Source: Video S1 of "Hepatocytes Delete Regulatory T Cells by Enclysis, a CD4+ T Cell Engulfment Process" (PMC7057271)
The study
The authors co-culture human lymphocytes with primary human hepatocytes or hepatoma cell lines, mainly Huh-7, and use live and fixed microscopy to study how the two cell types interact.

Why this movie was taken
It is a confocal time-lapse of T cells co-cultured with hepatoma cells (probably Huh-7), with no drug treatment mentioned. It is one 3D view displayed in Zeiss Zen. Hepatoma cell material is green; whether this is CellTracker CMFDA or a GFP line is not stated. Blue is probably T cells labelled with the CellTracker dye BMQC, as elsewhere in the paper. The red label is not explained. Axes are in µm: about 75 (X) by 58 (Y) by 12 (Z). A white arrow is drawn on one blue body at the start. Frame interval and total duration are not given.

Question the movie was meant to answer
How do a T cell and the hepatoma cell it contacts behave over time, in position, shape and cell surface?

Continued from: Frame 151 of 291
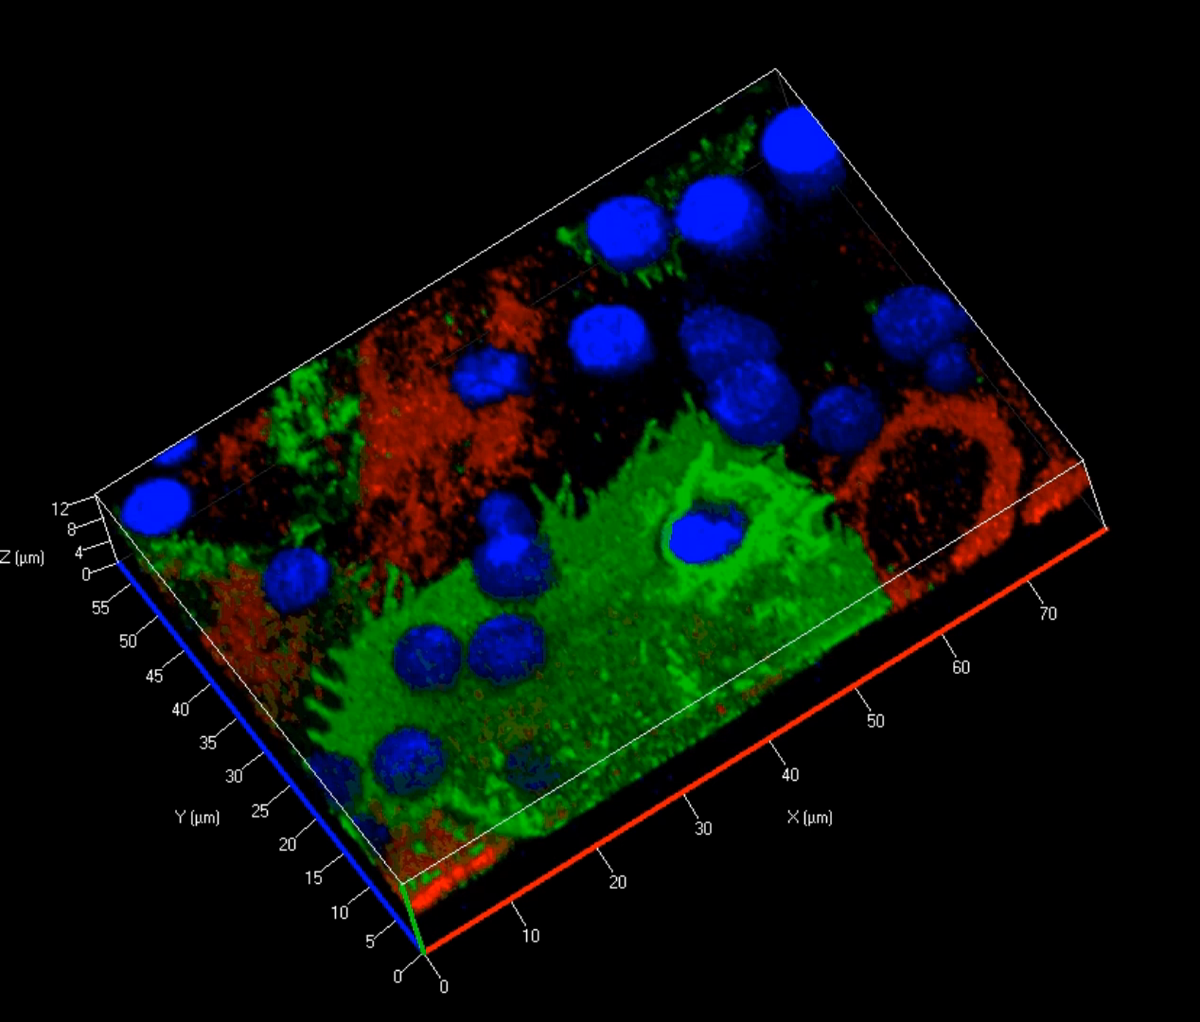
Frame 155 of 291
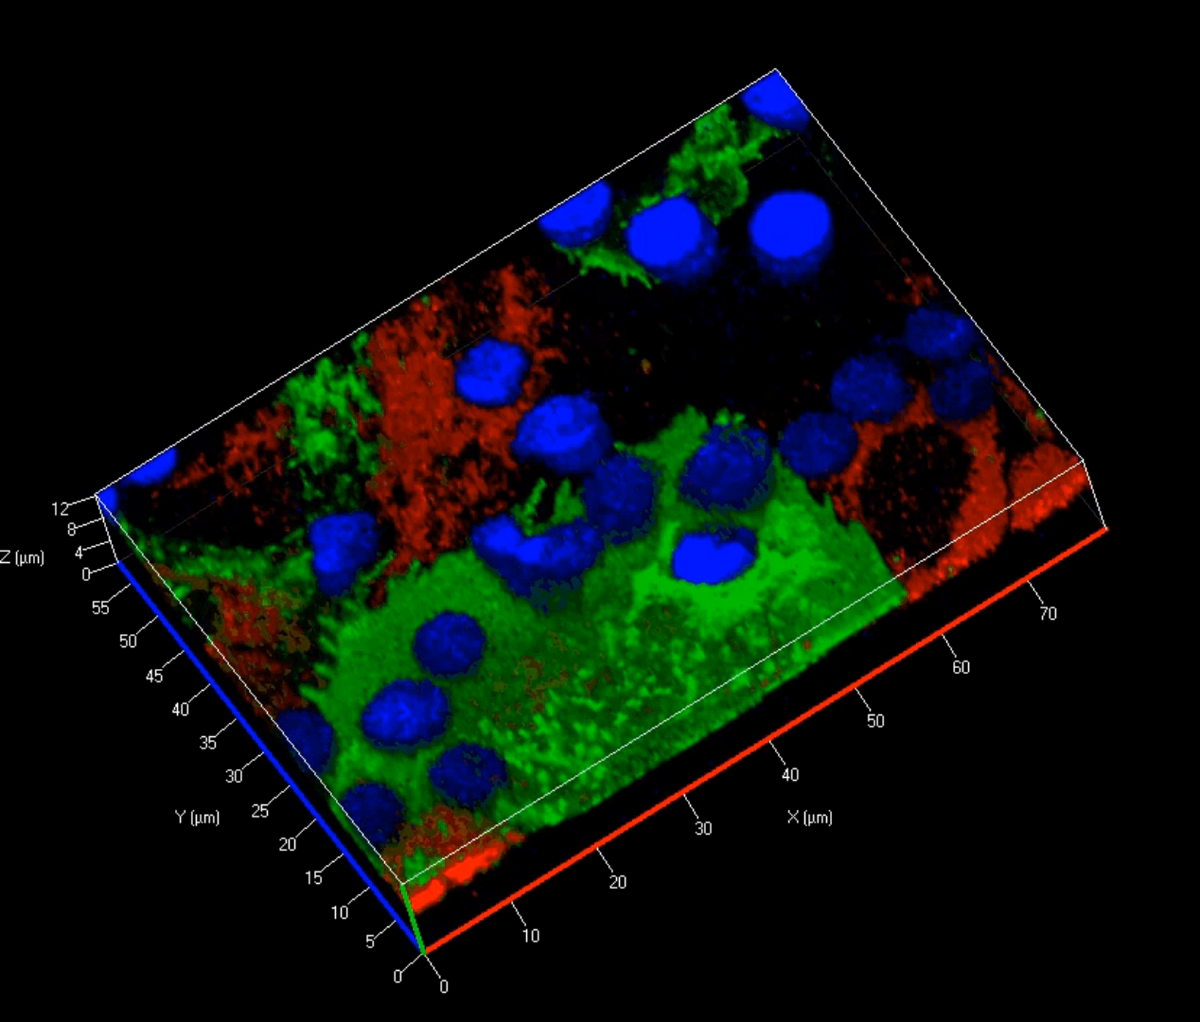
The hepatoma cell is still rebuilding its surface around the contacted T cell, and the nearly complete collar has not lasted. The branching folds toward the margin have given way to a broad, smoother sheet along the T cell's near side and one flank, with only a short strip on the other. The far side now shows little raised material, so the collar was probably a passing arrangement of actin-driven ruffles rather than steady progress toward closure. The response is also no longer confined to the contact: many short ridges, probably small ruffles or microvilli, now cover the hepatoma cell body well away from this T cell.

The T cell has shifted by less than half its diameter and keeps its notch. Its persistence inside the hepatoma outline fits adhesion or loose confinement, but engulfment is not shown.

A second T cell now overlaps the margin just beyond it, with hepatoma label fringing its outer edge, perhaps from protrusions touching it. Farther along the margin, T cell material forms a crescent beside hepatoma spikes, either one cell deforming as it crawls or two overlapping.

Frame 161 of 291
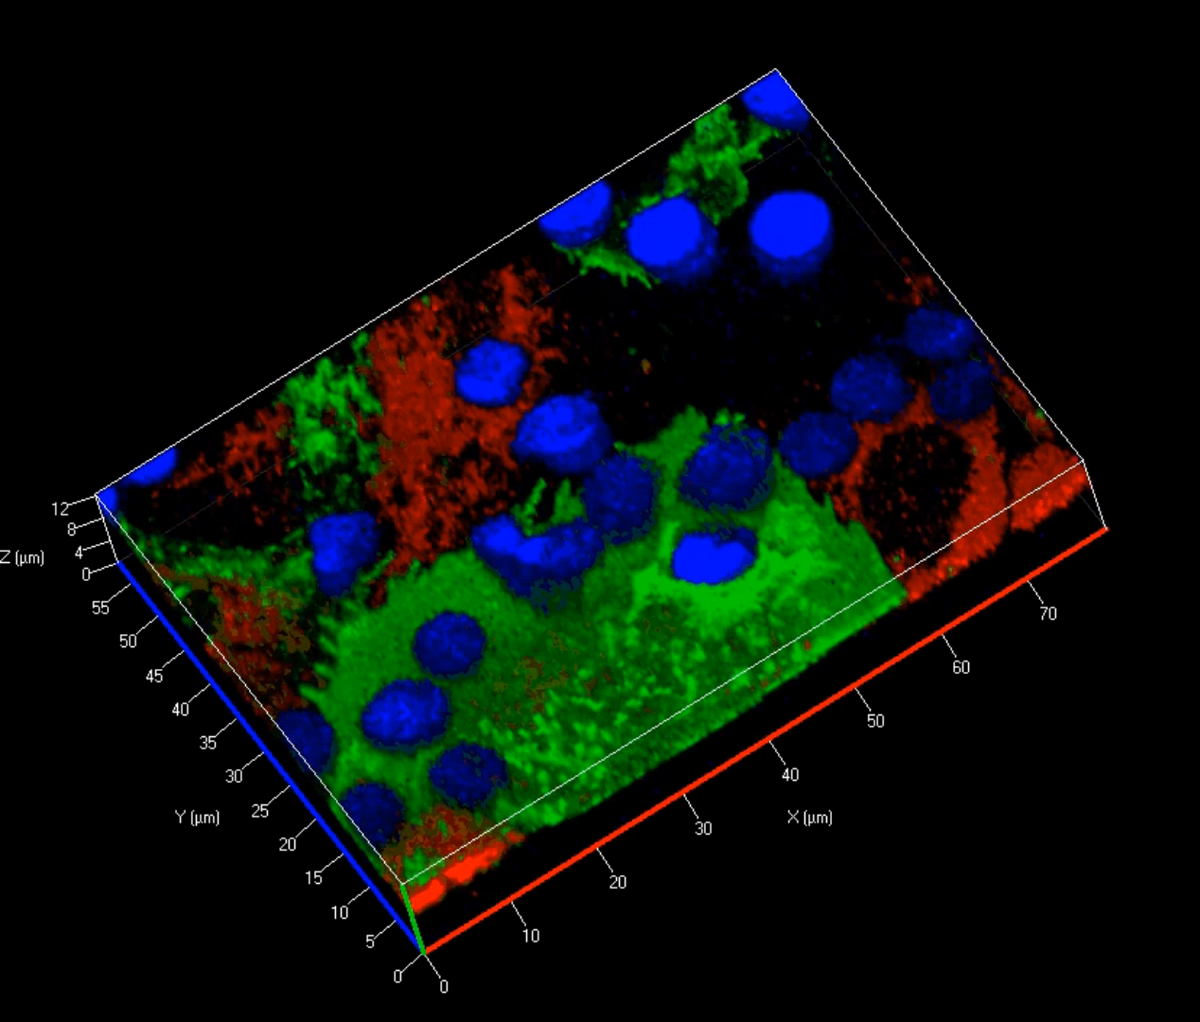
Neither the T cells nor the hepatoma cell visibly changes over this interval. The contacted T cell, the broad hepatoma sheet beside it, the second T cell at the margin and the neighbours' granules all match, so this is probably another held time point and not a pause in ruffling or migration.

The contacted T cell's bright face is flat and sharply edged, much like the flat-topped T cells away from this hepatoma cell, because the upper limit of the imaged volume cuts through it. The exposed face is therefore no sign of an open pocket, since hepatoma membrane could lie above it unseen.

The hepatoma cell seems to respond on two scales. The tall, broad sheet stands only beside the contacted T cell; the dimmer T cells at its other end lack one, though they may simply lie lower. The short ridges, by contrast, are spread across the cell body, so surface activity as a whole is not restricted to the contact.

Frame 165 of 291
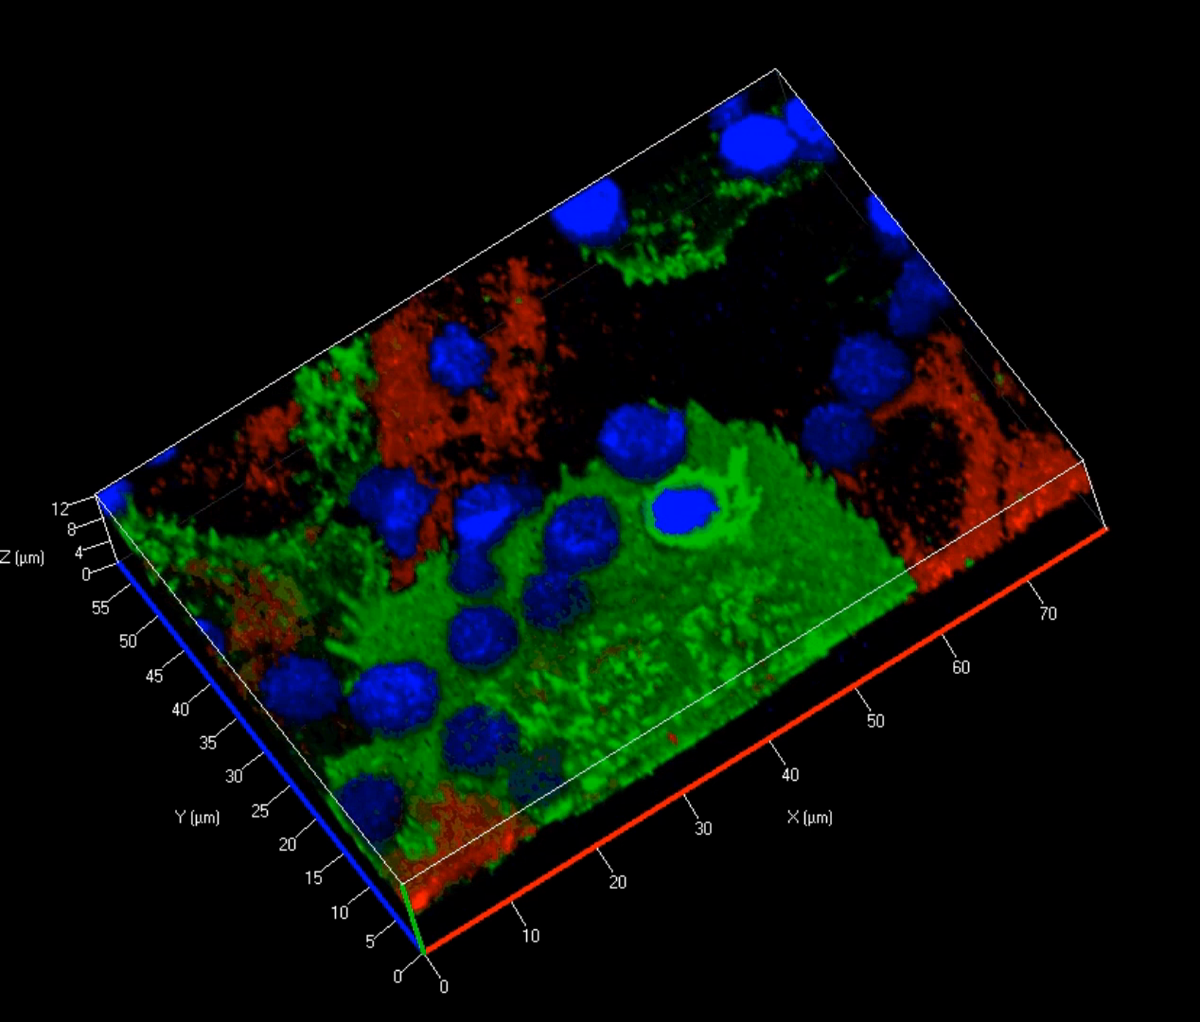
The hepatoma cell has raised its surface around the contacted T cell again, this time as a closed ring in this view, with branching folds reaching toward the margin. I was too quick to call the earlier collar a passing arrangement: its return suggests repeated, probably actin-driven attempts at wrapping, or a rim that the T cell keeps pushing up as it moves.

The T cell, identified by its position and bright face, has shifted by nearly its full diameter, between 6 and 7 µm, toward the margin, so it is still mobile although walled. Its notch and dim side are no longer visible, perhaps because the hepatoma wall now covers that side or because the T cell has rounded or turned. The wall reaches the top of the imaged volume, consistent with a deep cup, but closure overhead remains unseen. Short ridges still cover the hepatoma body away from the contact.

Other T cells have rearranged too, and one near the margin looks waisted, either squeezing as it crawls or overlapping another. The change came in a single jump, then a held view.

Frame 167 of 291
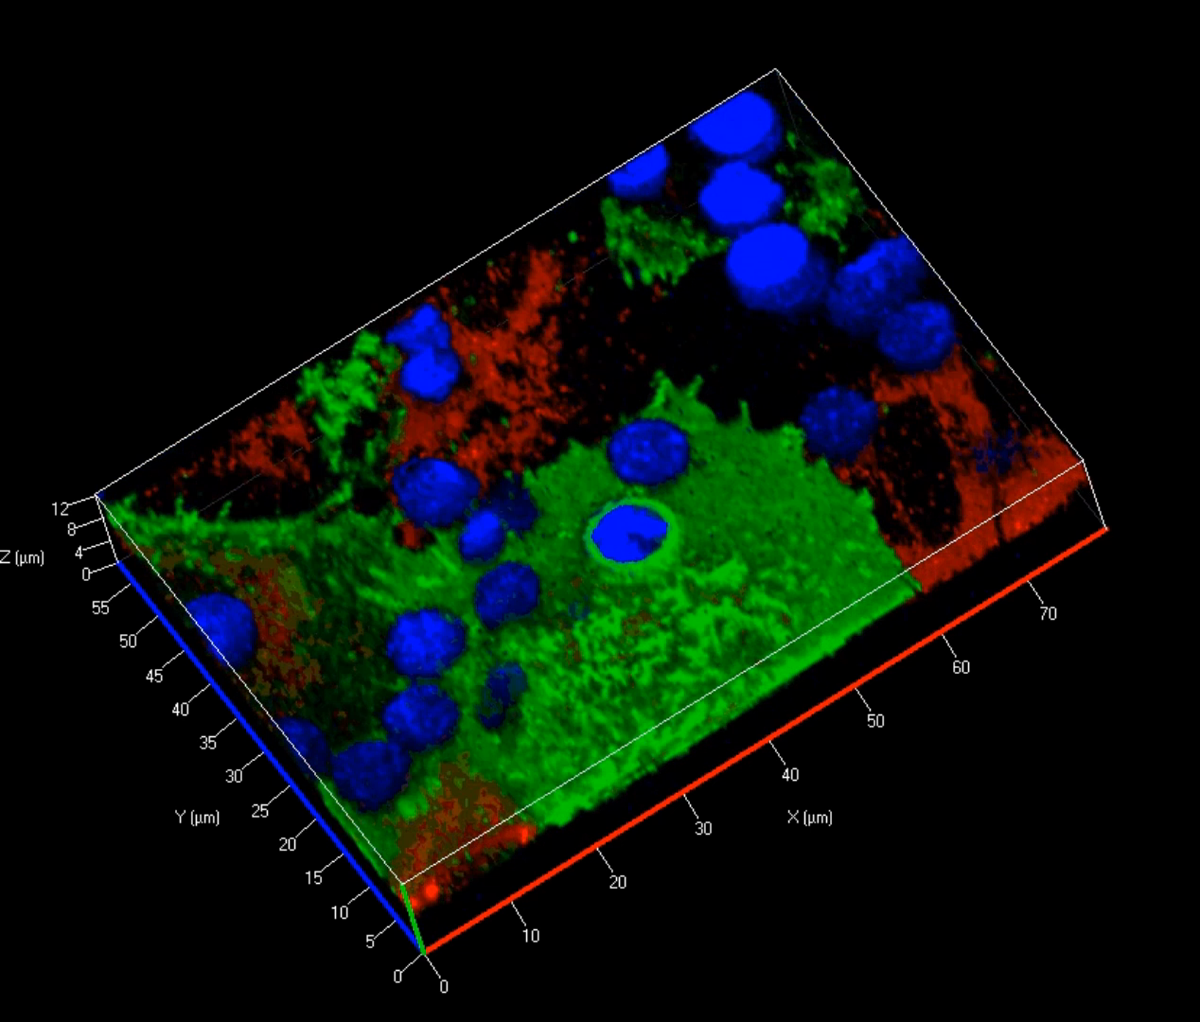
The hepatoma cell now encircles the contacted T cell with a thin, even, closed rim, and the branching folds that reached toward the margin have gone. The T cell, identified by position and bright face, has moved most of its diameter inward, yet the ring is intact around it. A wall that persists or re-forms at each new place favours a deep cup moving with the T cell, probably with actin-driven reshaping, although a T cell pushing up membrane as it crawls could look similar.

The T cell's inward move takes it from the thin hepatoma margin toward the cell body, whose short ridges are now dense. A companion cross-section shows that this body has thickened, with its granular cytoplasm standing about 2 µm higher than at the start. A thicker host would leave more room for a T cell to sink into.

A dim dent now cuts into the T cell's face from its near side, unlike the earlier far-side notch, so the T cell has probably turned or reshaped within the wall. Closure above remains unseen.

The second T cell has barely moved, but spiked hepatoma margin now extends beyond it without a raised collar. Contact alone may therefore not trigger a wall, unless this T cell lies lower. Elsewhere T cells have rearranged more widely.

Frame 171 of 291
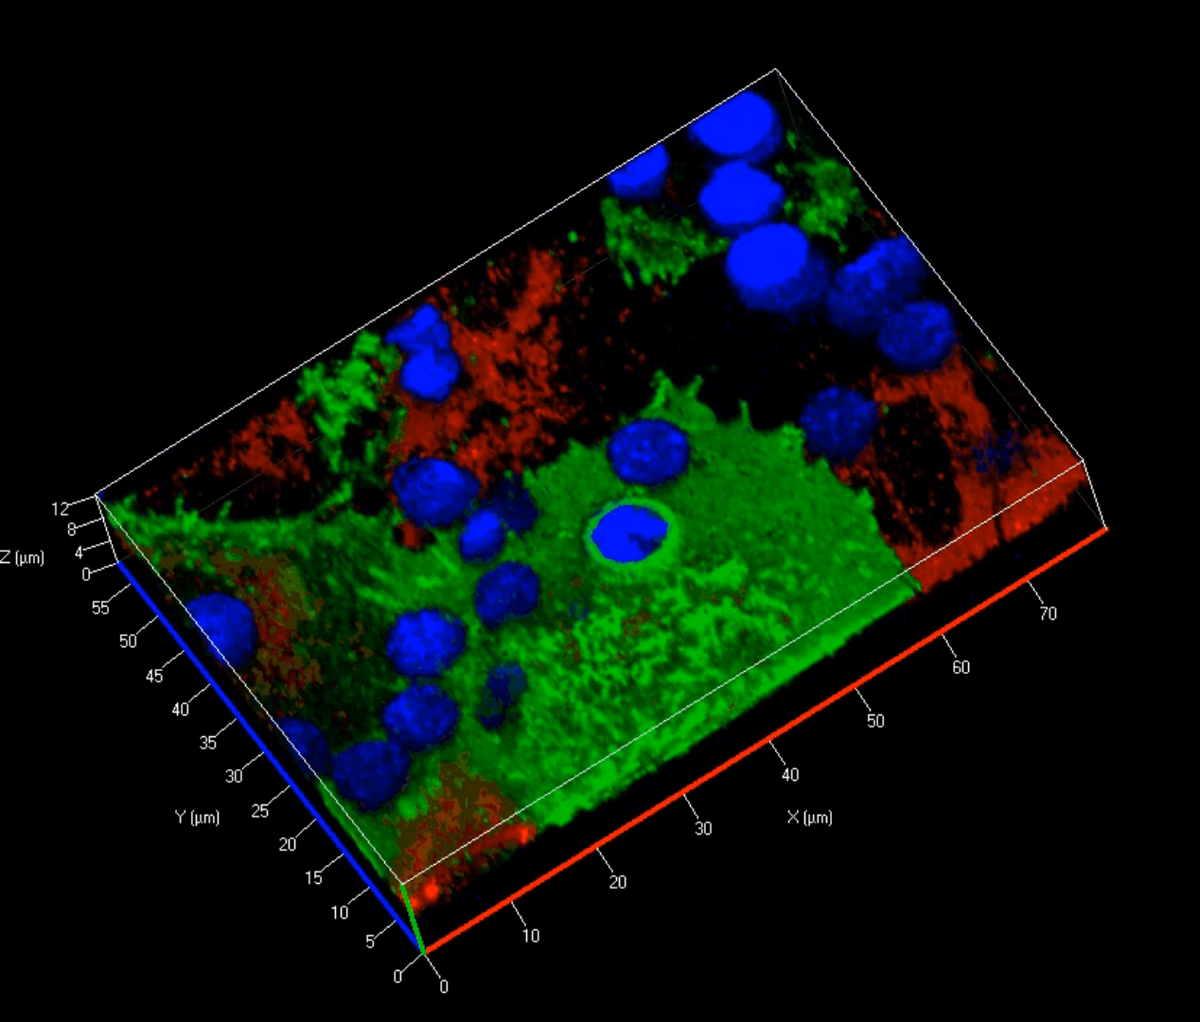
Neither the T cells nor the hepatoma cell visibly changes over this interval. The ring, the contacted T cell's dent, the marginal spikes and the neighbours' granules all match, so this is probably one held time point and says nothing about how long the ring lasts.

The held view does clarify the wall. The hepatoma surface slopes up to a narrow bright rim close against the T cell, more like a raised, fitted cup than a loose ruffle. The dent in the T cell's face holds no obvious hepatoma label, so a thick hepatoma fold is probably not pushing in there; a hollow in the T cell or a dye-poor region, perhaps its nucleus, seems likelier.

The second T cell has a rounded, speckled surface and no flat bright face, so its top probably lies within the imaged volume. That supports my caveat that it lies lower, but it appears uncovered there, so wrapping still looks selective at this moment.

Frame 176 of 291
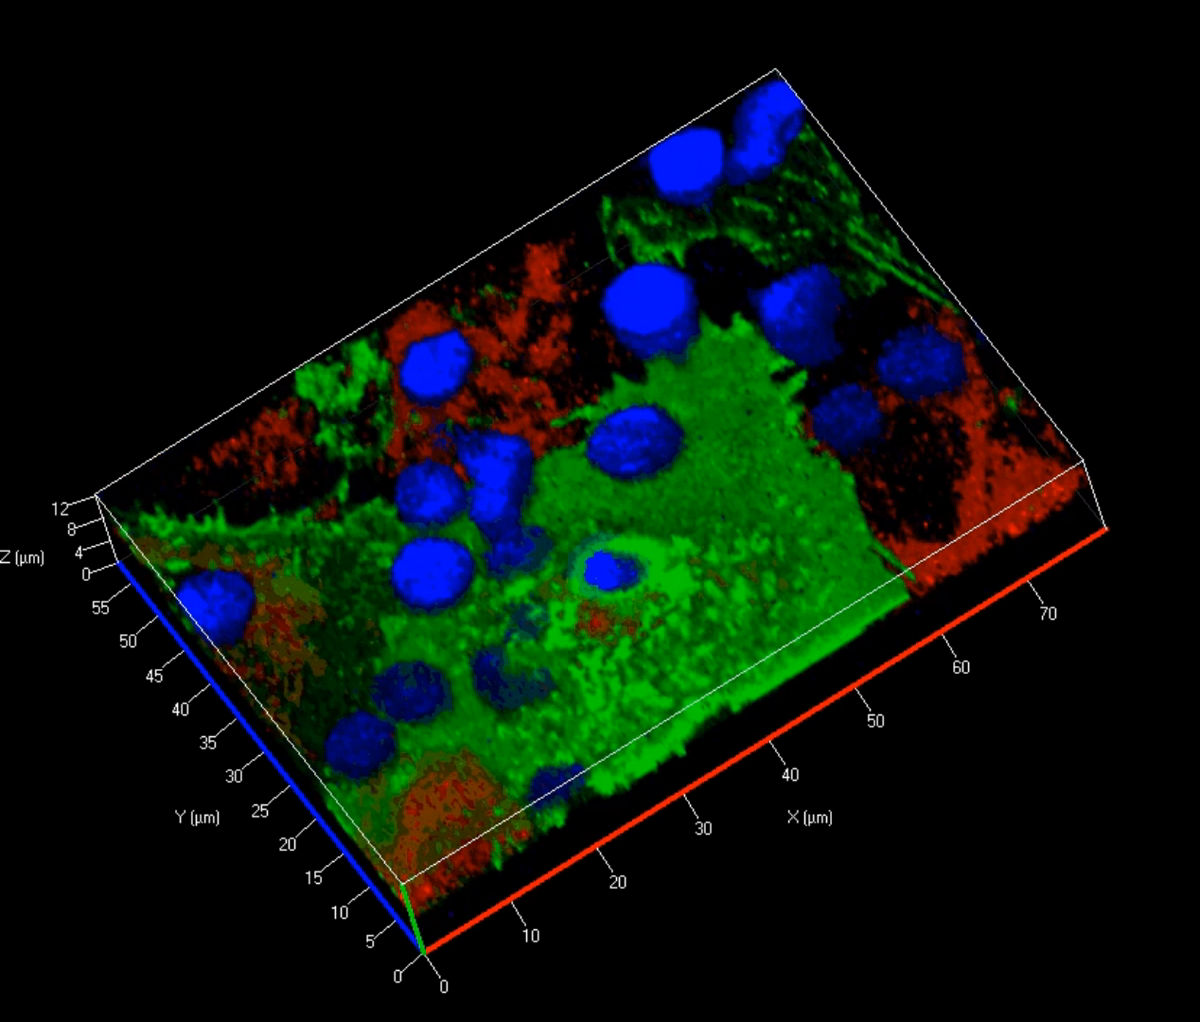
The hepatoma cell has taken the contacted T cell deep into its body. The thin rim has become a thick, lopsided collar, and the T cell's exposed face has shrunk to about half its former area. A companion cross-section of this time point shows hepatoma label lining both flanks and the underside of the T cell, with granular hepatoma cytoplasm pushed up on either side. The T cell is therefore embedded in a deep pocket rather than perched on the sheet. This is the strongest sign of engulfment so far, probably by an actin-driven cup, but the T cell's top still meets the limit of the imaged volume, so an opening there cannot be excluded. The T cell, identified by its position, has moved about 4 to 5 µm farther inward, with granular label now clearer beside it, which fits its arrival at the thicker part of the cell.

The hepatoma margin has meanwhile advanced as a spiked lobe, probably a lamellipodium. The second T cell has barely moved but now lies well inside that margin, oval and still without a collar, so wrapping remains selective. Both changes took no more than about 10 minutes.

